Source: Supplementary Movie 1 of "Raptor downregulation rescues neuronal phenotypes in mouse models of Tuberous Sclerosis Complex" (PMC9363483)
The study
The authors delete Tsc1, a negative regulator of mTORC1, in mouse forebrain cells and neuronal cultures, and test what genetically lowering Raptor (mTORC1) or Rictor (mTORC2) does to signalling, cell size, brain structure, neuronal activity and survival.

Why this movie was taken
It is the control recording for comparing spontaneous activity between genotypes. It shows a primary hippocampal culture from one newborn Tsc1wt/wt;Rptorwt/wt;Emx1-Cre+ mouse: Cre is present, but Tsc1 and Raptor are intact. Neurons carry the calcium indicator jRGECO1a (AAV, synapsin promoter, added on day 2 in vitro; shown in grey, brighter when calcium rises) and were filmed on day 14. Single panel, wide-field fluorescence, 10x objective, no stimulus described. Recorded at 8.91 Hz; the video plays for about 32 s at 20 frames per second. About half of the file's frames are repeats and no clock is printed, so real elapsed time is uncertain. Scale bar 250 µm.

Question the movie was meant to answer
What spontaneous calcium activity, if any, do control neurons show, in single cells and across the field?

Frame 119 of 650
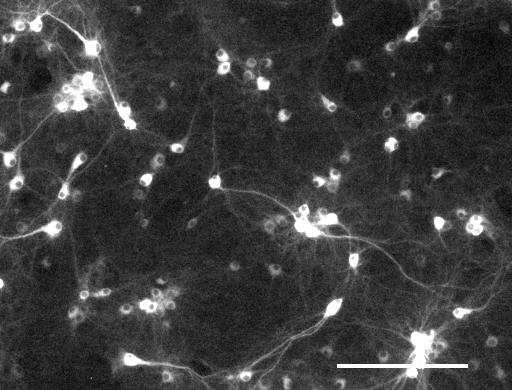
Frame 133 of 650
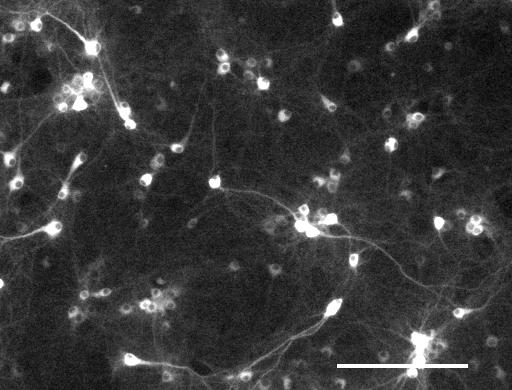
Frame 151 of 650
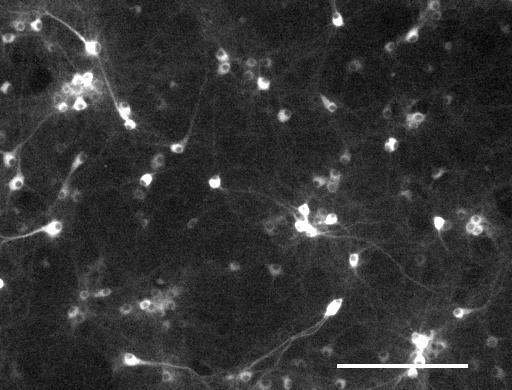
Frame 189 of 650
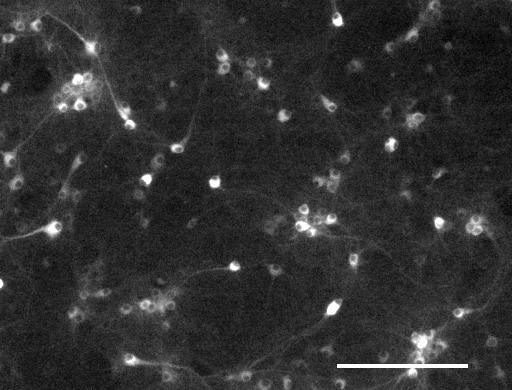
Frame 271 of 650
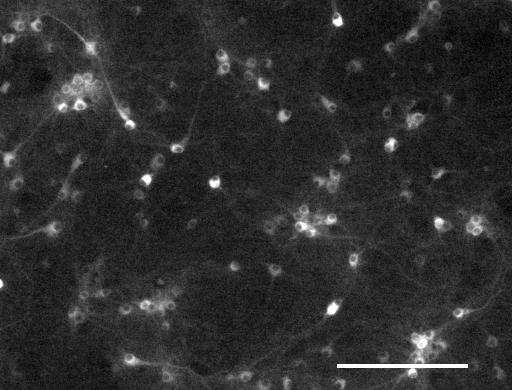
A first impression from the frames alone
A neuron recruited late and weakly by the network burst later gives its strongest response alone. Seen: this soma is small and modest through frames 81-93, when most of the field is saturated. It then fills to saturation at frames 189-223 with its long curved process lit, while neighbours stay at rest, and declines by frames 241-260. It is probably the late recruit of note 4. Inference: a cell that fires hardest outside the burst is not simply a weakly coupled follower. It may be inhibited during the burst and released afterwards, have intrinsic plateau or rebound firing, or be an interneuron under different control. Averaging activity across the field would hide such anti-phase cells.

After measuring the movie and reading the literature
A neuron answers loudest after the group burst
In a healthy mouse neuron culture, one nerve cell joined the single field-wide burst slightly late, then about six seconds later gave a larger and longer signal while nearly all other cells were quiet; why it did so was not tested.

What cannot be tested comes first: this movie has one large burst, no drug and no cell marker, so cause and cell type are open. What can be seen is the timing and size of one neuron's calcium signals.

A control hippocampal culture produces one field-wide burst near frame 75. The reader picked a solitary neuron that seemed to join late and weakly and then to respond hardest alone. The pixels support most of this, but not 'weakly'. The soma and its curved process light at frames 79-83 and again at 187-223, so it is one cell. It is flat at 75-77, when the field is at its height, and peaks at 83. Of 193 responding somata, 170 cross half-rise earlier and 20 later, so it is late but not the latest. Its burst rise is above the 90th percentile of unsaturated responders; it looked small beside clipped cells.

The solo event is real. It is 1.74-2.03 times the burst rise over eight measuring choices, and 1.45 by the most conservative one; clipping of the solo peak lowers these values. It lasts about 3.7 s, begins about 6 s after the burst, climbs in steps and ripples as it fades. Five of 225 somata show steps in that window, and three other spots rise slightly. The process signal fades before the soma does. Drift, repeated frames and background steps do not explain the event.

Recurrence is thin. By one test, 1 of 181 unsaturated somata qualifies in the other wild-type culture, Movie 4, and 0 of 478 in the other three movies. The Movie 4 cell is silent in 2 of 2 bursts and active about five times between them. It is a cleaner case of staying out of bursts, but not the same behaviour, since the focal cell takes part. At least four other main-movie neurons hold long elevations that begin before the burst, so long single-cell events are common here.

Ordinary variety in how strongly neurons follow the network is enough. Inhibition with release, barrage firing and depolarisation block remain untested. A 6 s gap argues against simple rebound, barrage firing needs longer induction, and in similar cultures interneurons respond early rather than late.

The paper plots transients outside network events and incomplete participation but, in what I opened, does not single out such cells. Cortical 'soloists' with negative population coupling are the nearest known case.

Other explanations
(1) Inhibited or held down in the burst and then released (about 15%; untested). FOR: delay while neighbours peak; solo falls in the post-burst lull; the Movie 4 cell shows no rise in 2 of 2 bursts, and its event (71 at frame 361) was already falling (43 at 367) as burst 2 began. AGAINST: the focal burst rise is large; the apparent dip at frame 75 is background haze, as the raw soma rose 90 to 104; 6 s is too long for ordinary post-inhibitory rebound (established knowledge).
(2) Interneuron with persistent barrage firing (about 10%; untested). FOR: slow small rise at ~135-177 before a sustained event. AGAINST: published barrage firing needs hundreds of evoked spikes, typically 5-20 s of stimulation; a single short burst is much less; no cell marker.
(3) Depolarisation block in the burst (about 5%): calcium would usually stay high; not testable.
(4) Optical or display artefact (about 5%): clipping would understate the solo; drift is small; the process lights with the soma early in the event. A nonlinear display would change the ratio but not its order.
(5) Two overlapping cells (about 5%): a faint second soma at x~222,y~259 shows no solo event.

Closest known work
NEAREST: PMC6450901 (opened), rat motor cortex 'soloists' and 'choristers', some with negative population coupling. Same: a minority fires independently of or against the population. Differs: spiking in vivo. Left as new here: only that a cell in a control hippocampal culture, with burst and solo seen in one recording, has its larger calcium event outside the burst.
PMC3952511 (opened): interneuron barrage firing. Same: sustained firing without continuing stimulus. Differs: long induction, patch clamp, identified cells.
PMC12839610 (opened): 14 DIV hippocampal culture; GABAergic neurons respond EARLIER than glutamatergic ones to agonists, and GABA-A block removes the delay. This speaks against reading lateness as a sign of an interneuron. Differs: agonist-evoked.
PMC10987725 (opened): epileptiform bursts in similar culture; nothing on between-burst solo cells in the passages read.
PMC1857824 (opened, but no search word matched; abstract only): mixed single-neuron firing patterns in dissociated hippocampal cultures.

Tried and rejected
First census ranked many cells as solo > burst, but most were clipped cells, slow burst decay around 153-189, or background rings flooded by haze; rejected on raw traces. Stricter census recovered the focal cell as positive control, plus x184,y272 (discounted: its ring is haze-dominated, so its burst response is unreliable) and one Movie 4 cell. It cannot judge cells clipped in the burst (79 of 225 somata in the main movie), so frequency is uncertain. Inhibition inferred from the frame-75 dip: rejected. 'Recruited weakly': rejected. One script failed and was rewritten. True dF/F was not obtainable: 8-bit, contrast-stretched video with unknown offset; ratios assume a linear display.

